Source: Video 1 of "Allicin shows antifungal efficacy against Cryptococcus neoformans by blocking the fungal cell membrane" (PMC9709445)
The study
The authors make allicin, a garlic compound, by reacting alliin with alliinase, and test what it does to the yeast C. neoformans in culture and in infected mice.

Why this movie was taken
It appears to belong to the short-term live imaging of C. neoformans strain H99, photographed continuously for about 6 h in 384-well plates (5 × 10^4 cfu/ml) on an Olympus IX83 microscope. The series had an untreated control and allicin at 1, 2 and 4 MIC (MIC = minimal inhibitory concentration, 2 µg/ml for this strain). The caption and frames do not say which condition this file shows; it may be untreated or treated. Single grey-scale panel; no fluorescent marker is mentioned for this experiment. Thin white ellipses are drawn at fixed places; the paper does not explain them. The printed clock (h:min:s) runs from 00:00:00 to 06:28:16 over 449 frames, about 52 s apart if evenly spaced. No scale bar.

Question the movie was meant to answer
Do the yeast cells divide or change in number or appearance during these hours in this condition, and if so, when?

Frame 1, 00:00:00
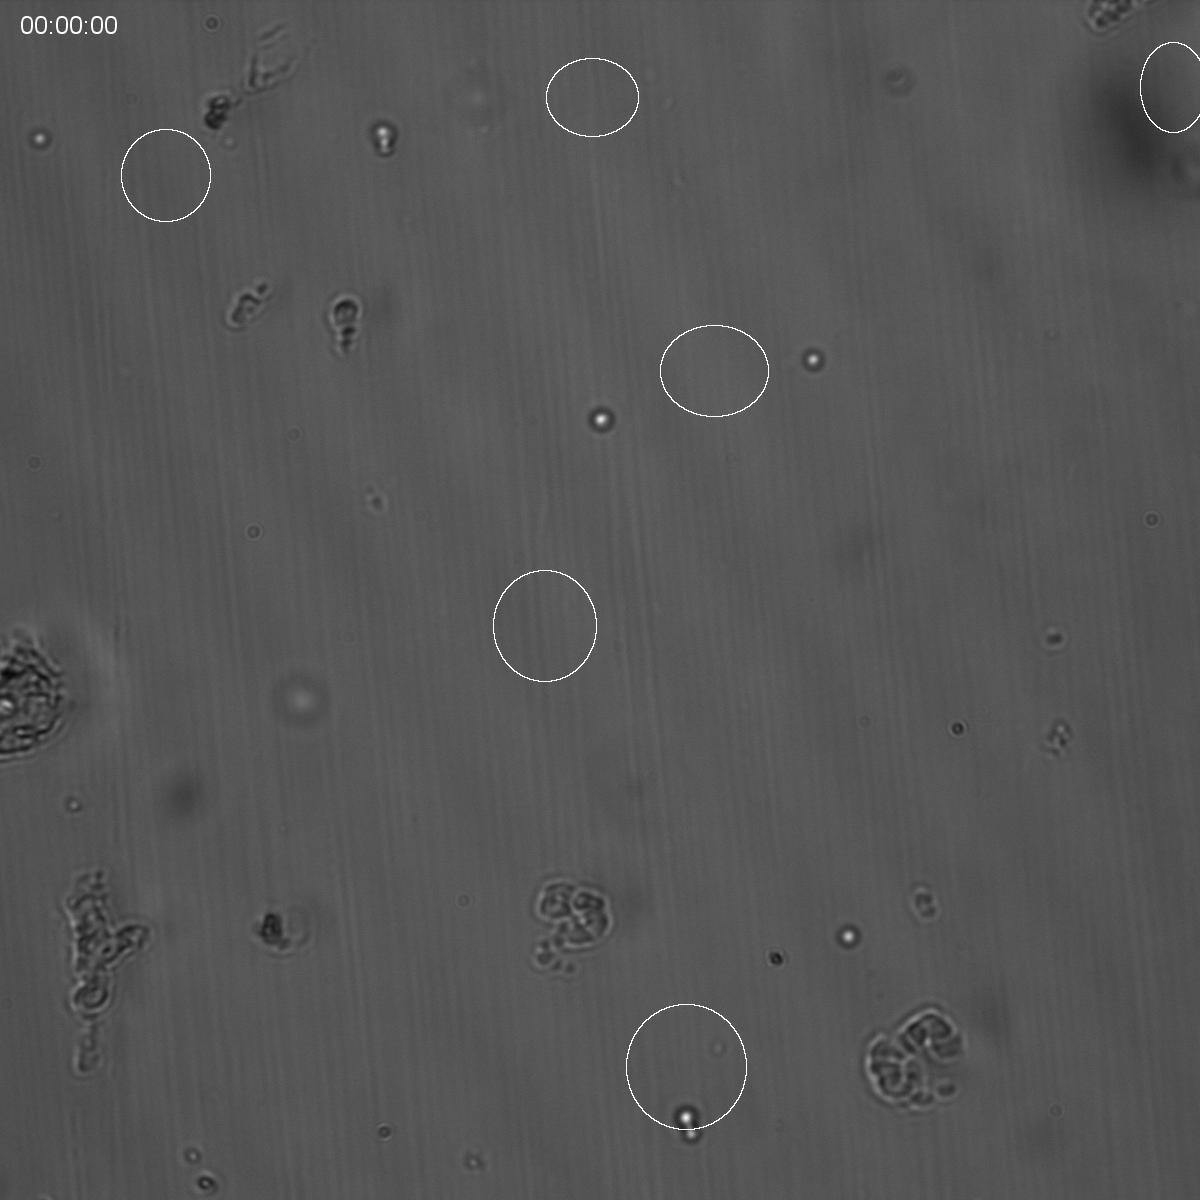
Cryptococcus neoformans is an encapsulated yeast that multiplies by budding: a mother cell grows a daughter at a narrow neck, fills it with cytoplasm and a nucleus, and then separates from it by septation. In rich medium, buds have been reported to emerge about every 75 minutes (PMC5137879), and poorer medium or temperature can stretch this, so a six-hour recording should catch at least one or two rounds in a growing population. Allicin crosses membranes and reacts with thiols in glutathione and proteins (PMC8001868). If it is present here, it could stall budding by upsetting redox balance and enzyme function, but the condition is not stated.

At the start the population is sparse, as expected from the low inoculum. The best candidates for single yeasts are the few scattered compact, round, refractile bodies, whose contrast comes from bending transmitted light. Two of them, one in the upper part of the field and one at the edge of the lowest ellipse, have a smaller body attached. These could be mothers with buds, but a single frame cannot exclude two cells merely touching. The larger lobed and granular masses may be clumped cells, collapsed cells or non-living aggregate; their identity is unresolved. Blurred bodies lie out of focus, so later settling could mimic an increase in number. Most ellipses enclose no obvious cell. Neither growth nor death can be judged yet.

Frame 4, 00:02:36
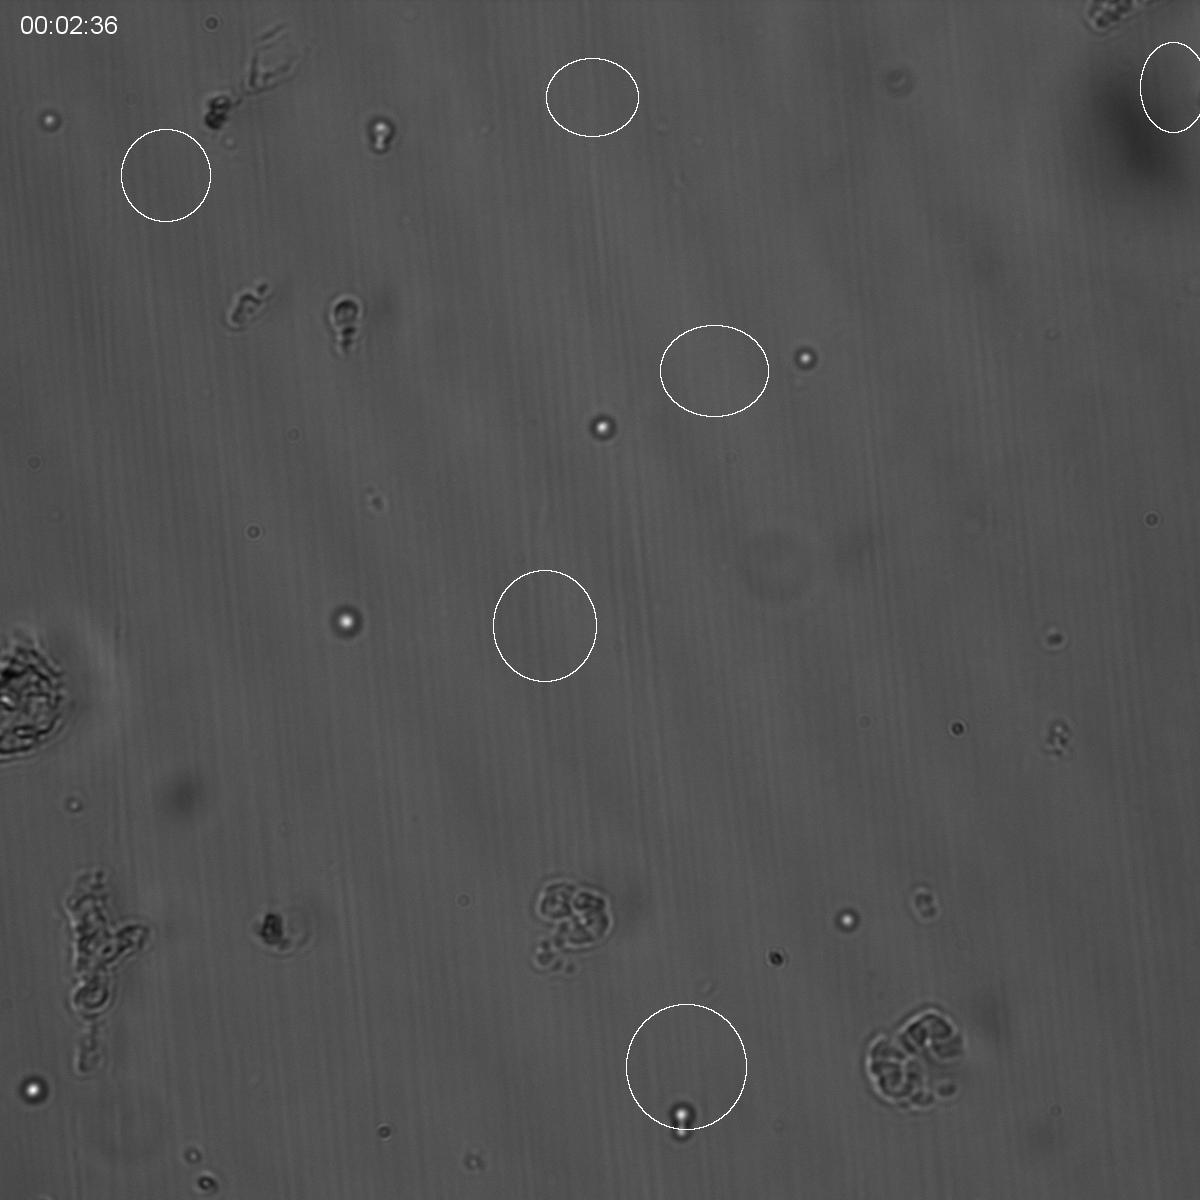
The yeast population is settling onto the well floor, not multiplying. A blurred cell to the left of the central ellipse sharpened steadily as it drifted, then slowed once in focus, as expected for a non-motile, slightly dense cell nearing the bottom, where fluid drag rises. A second cell came into focus near the lower left edge. These two arrivals raise the in-focus count without any division, confirming the earlier caution about settling.

The other round, refractile bodies shifted slightly in different directions, while the lobed masses and several small dark specks stayed put. This rules out stage drift; weak convection and Brownian motion probably jostle loosely held cells, whereas the masses are stuck down. Both two-part bodies moved with their parts together, which favours mother and bud over chance overlap, although adhering cells would do the same. No bud visibly grew, and under three minutes is too short to judge any effect of allicin.

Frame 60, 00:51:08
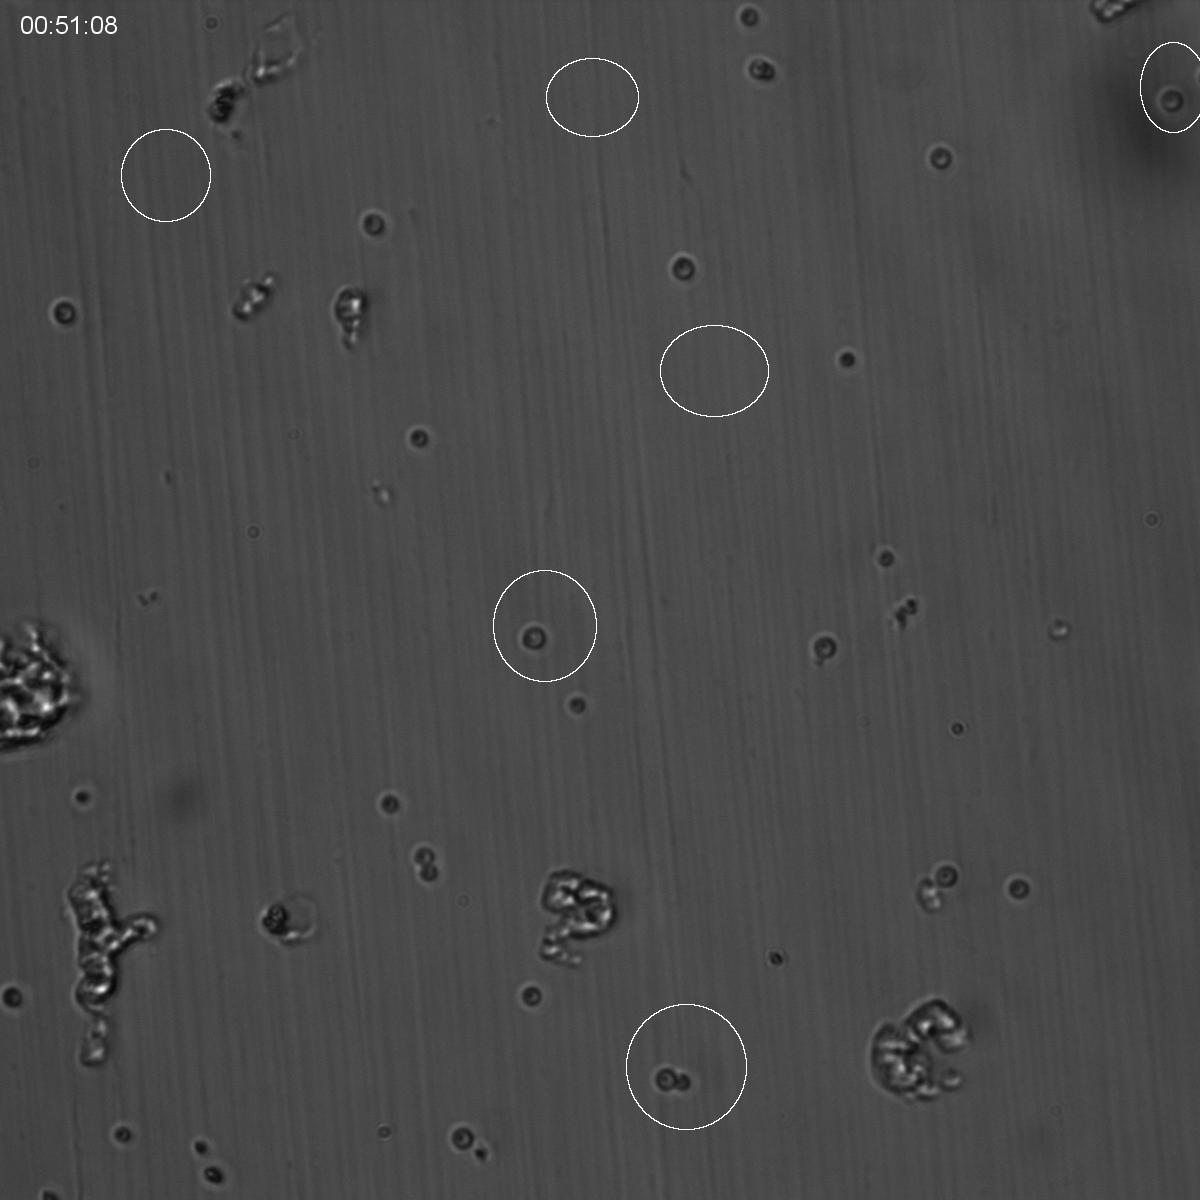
Free-floating yeasts are both sinking to the well floor and being carried along it, so recruitment rather than division is raising the count. Within the first ten minutes or so the loose cells took up a common heading toward the upper left, which has since become steeper, at roughly three-quarters of a cell diameter every 52 s; weak convection probably drives it. Round yeasts in view have gone from about half a dozen to roughly twenty in 49 minutes, too fast for a fungus whose buds emerge about every 75 minutes even in rich medium (PMC5137879). The joined pair above and to the left of the central lobed mass was already paired when it came into view.

Few cells have anchored. Most were swept on, including the upper two-part body and the cell left of the central ellipse. Exceptions are a yeast that settled in the central ellipse by about 27 minutes, with no clear bud, a single cell to the left of the branched mass, another that entered the far upper-right ellipse about 48 minutes in, and the pair in the lowest ellipse. That pair, first seen at the ellipse's edge, moved inward within about ten minutes, turned and stayed joined, supporting mother and bud, without clear bud growth.

The darker cell centres probably reflect focal drift, not death. An allicin effect remains untestable.

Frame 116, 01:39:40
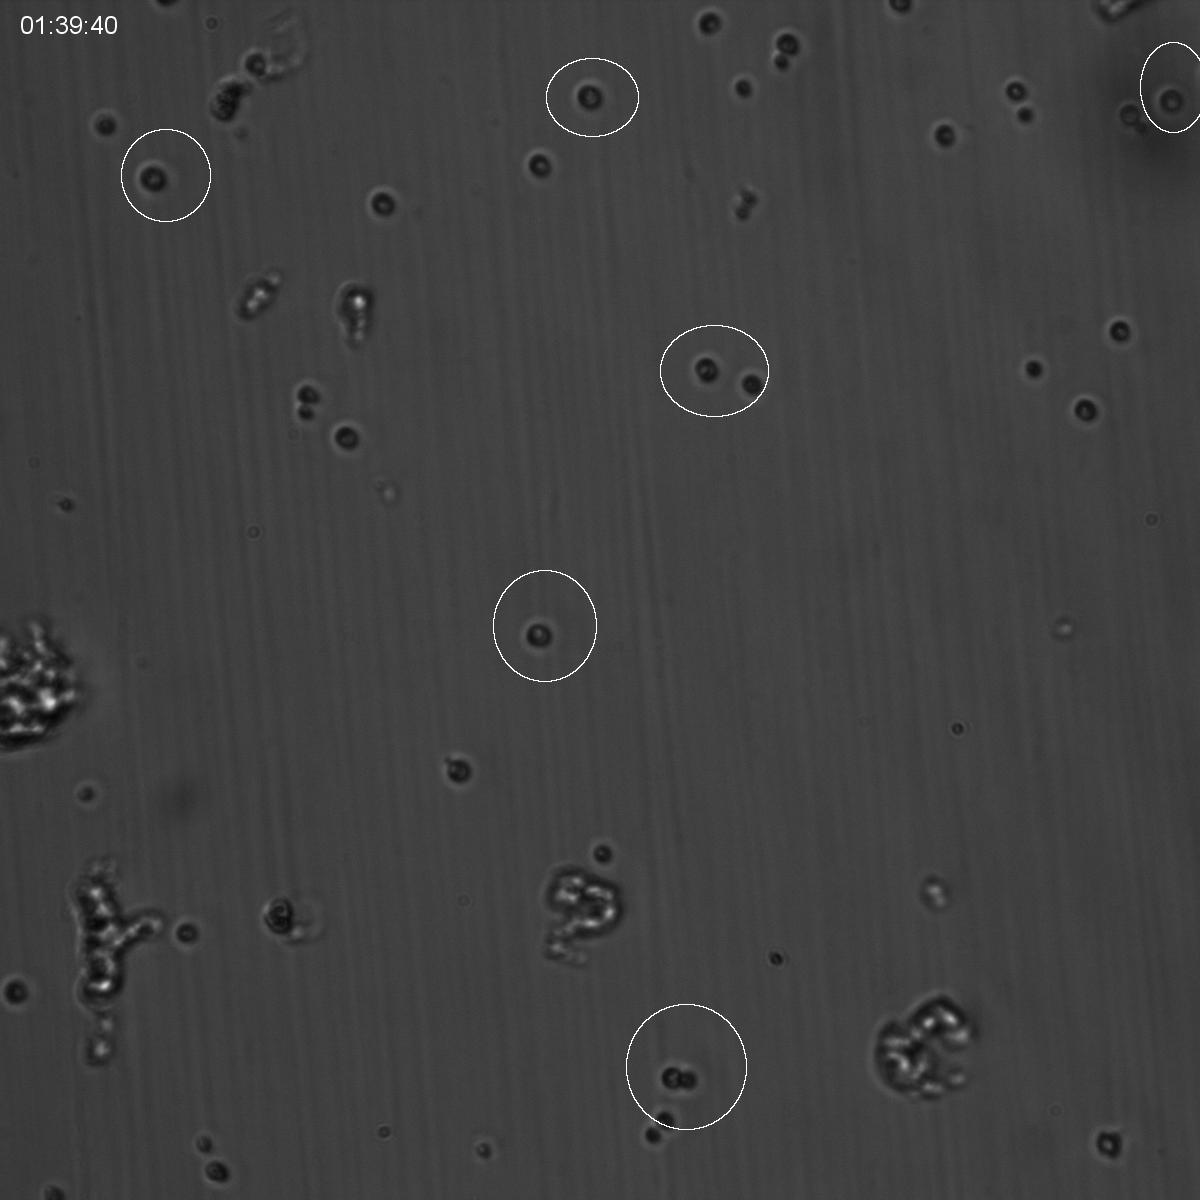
Yeasts are now attaching to the well floor, so individual cells can be followed for division. Single cells lodged in the middle-right ellipse by about 1:02, the upper-left one by about 1:06 and the top one by about 1:17, then stayed put. Capsule polysaccharide or wall contact probably holds them; in other work a capsule-deficient mutant could not form biofilm, and surface-attached cells release capsule polysaccharide onto the surface (PMC6244295). The ellipses therefore seem to mark cells chosen for tracking, including ones that had not yet arrived. Other cells outside the ellipses, one near the top edge and one near the lower right corner, have also stopped moving.

Unattached cells keep being replaced as the shared current swings from upper left to straight toward the top of the field, and the roughly thirty now in view still reflect delivery rather than division. The second cell in the middle-right ellipse is a visitor, full-sized, which drifted up from below within the last ten minutes. Several drifting pairs of unequal size are probably budding cells, but most cross the field too quickly to be followed for long. The anchored single cells show no clear bud, and the lowest pair remains joined without convincing enlargement. About half an hour of attachment is too short to infer arrest.

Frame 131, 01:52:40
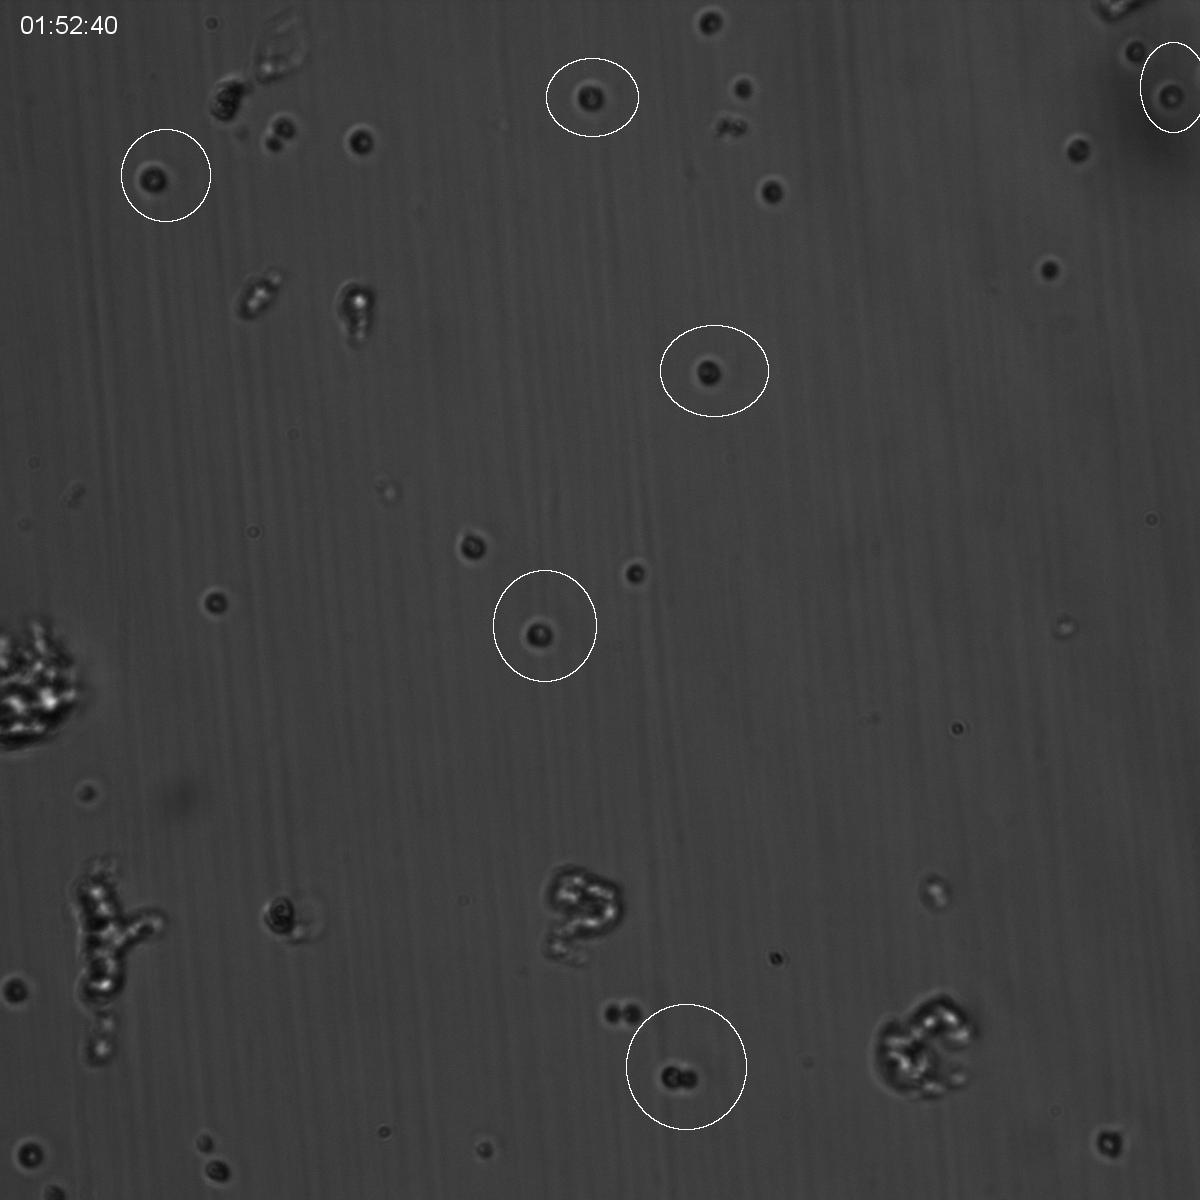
Two yeast populations are now clearly separate: cells gripping the well floor, and loose cells carried past them by a shared current. The single cells in the ellipses and the lowest pair hold position while loose neighbours travel toward the top of the field at unequal speeds. Weak convection probably drives this. The current is the one that earlier ran toward the upper left; it has turned, so sideways transport as well as settling keeps bringing cells in and out.

Contact alone does not make a cell stick. The visitor slid out of the middle-right ellipse by about 1:46, and another cell brushed a granular body and moved on. One small cell to the right of that ellipse slowed and has barely moved since about 1:48, so it may be attaching.

Drifting pairs stayed joined, one turning as it passed the lowest ellipse, which fits mother and bud or firm adhesion. Neither they nor the anchored cells show clear bud growth; thirteen minutes is too short to infer arrest.

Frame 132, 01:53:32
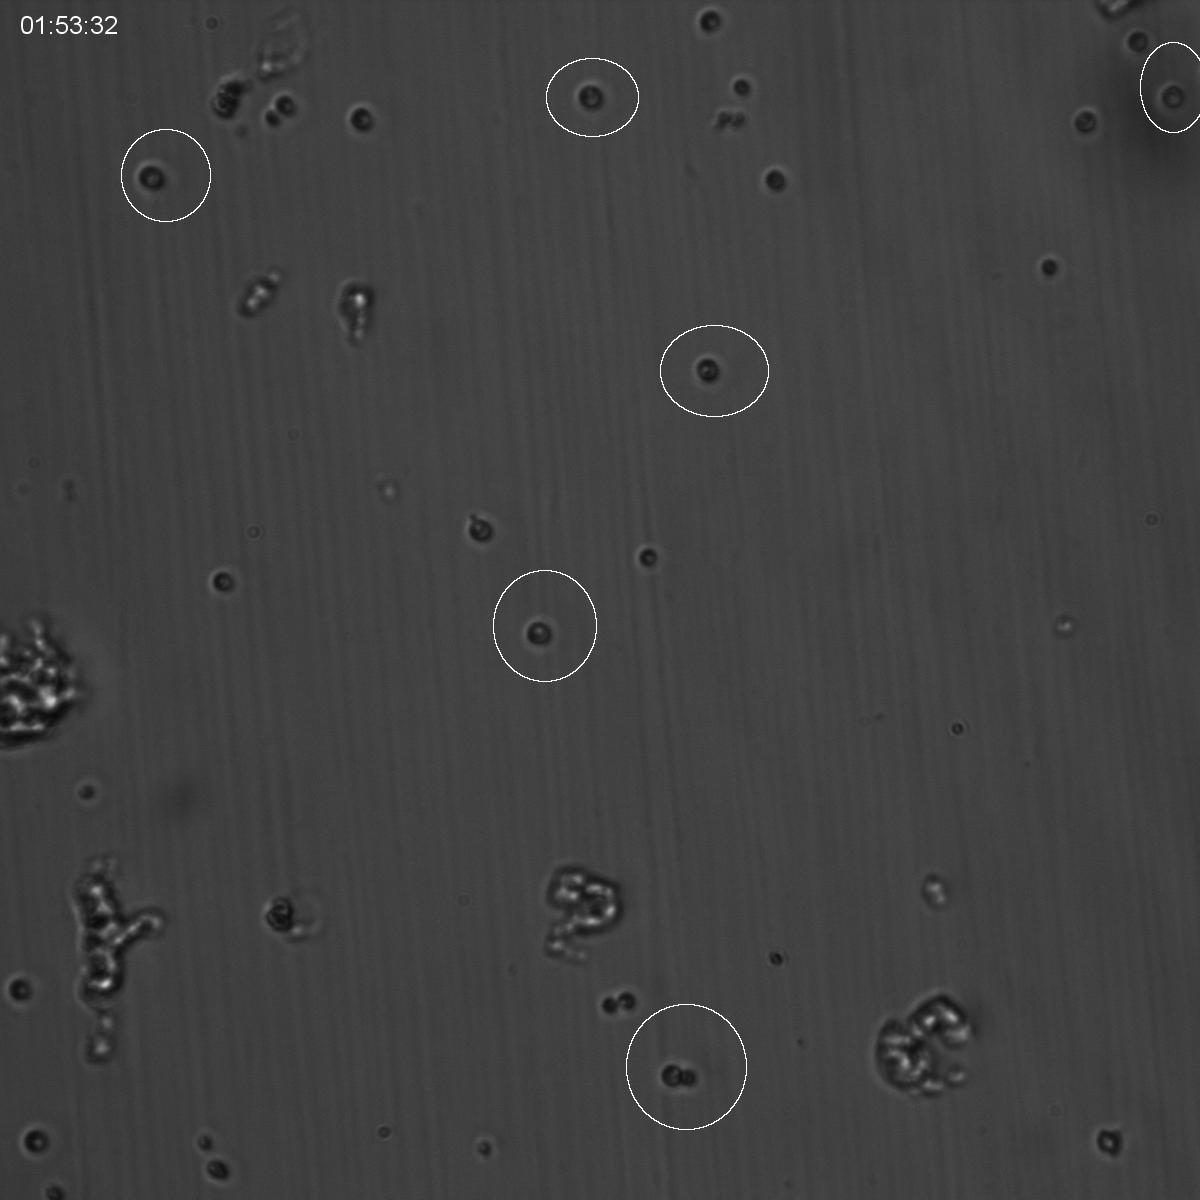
The loose yeasts are still being carried past the anchored ones, and one of them carries what may be a small bud. The drifting cell above and to the left of the central ellipse looked almost round 52 seconds ago and now has a tiny projection on its upper-left side. The projection did not form in that interval: the same cell has shown it on and off since about 1:28, on its upper-right, top or upper-left side as the cell rocked in the flow. It stands only about a quarter of the mother's width proud of the surface and has not enlarged in these 25 minutes. A bud is likely, although a firmly stuck particle would look similar. The pair beside the lowest ellipse also turned slightly while staying joined, so loose cells do rotate.

Loose neighbours moved most of a cell diameter or so toward the top of the field, whereas the ringed cells barely shifted. The small cell right of the middle-right ellipse also stayed nearly still, supporting attachment. No anchored cell shows a new bud, and this interval is too brief to test for arrest.

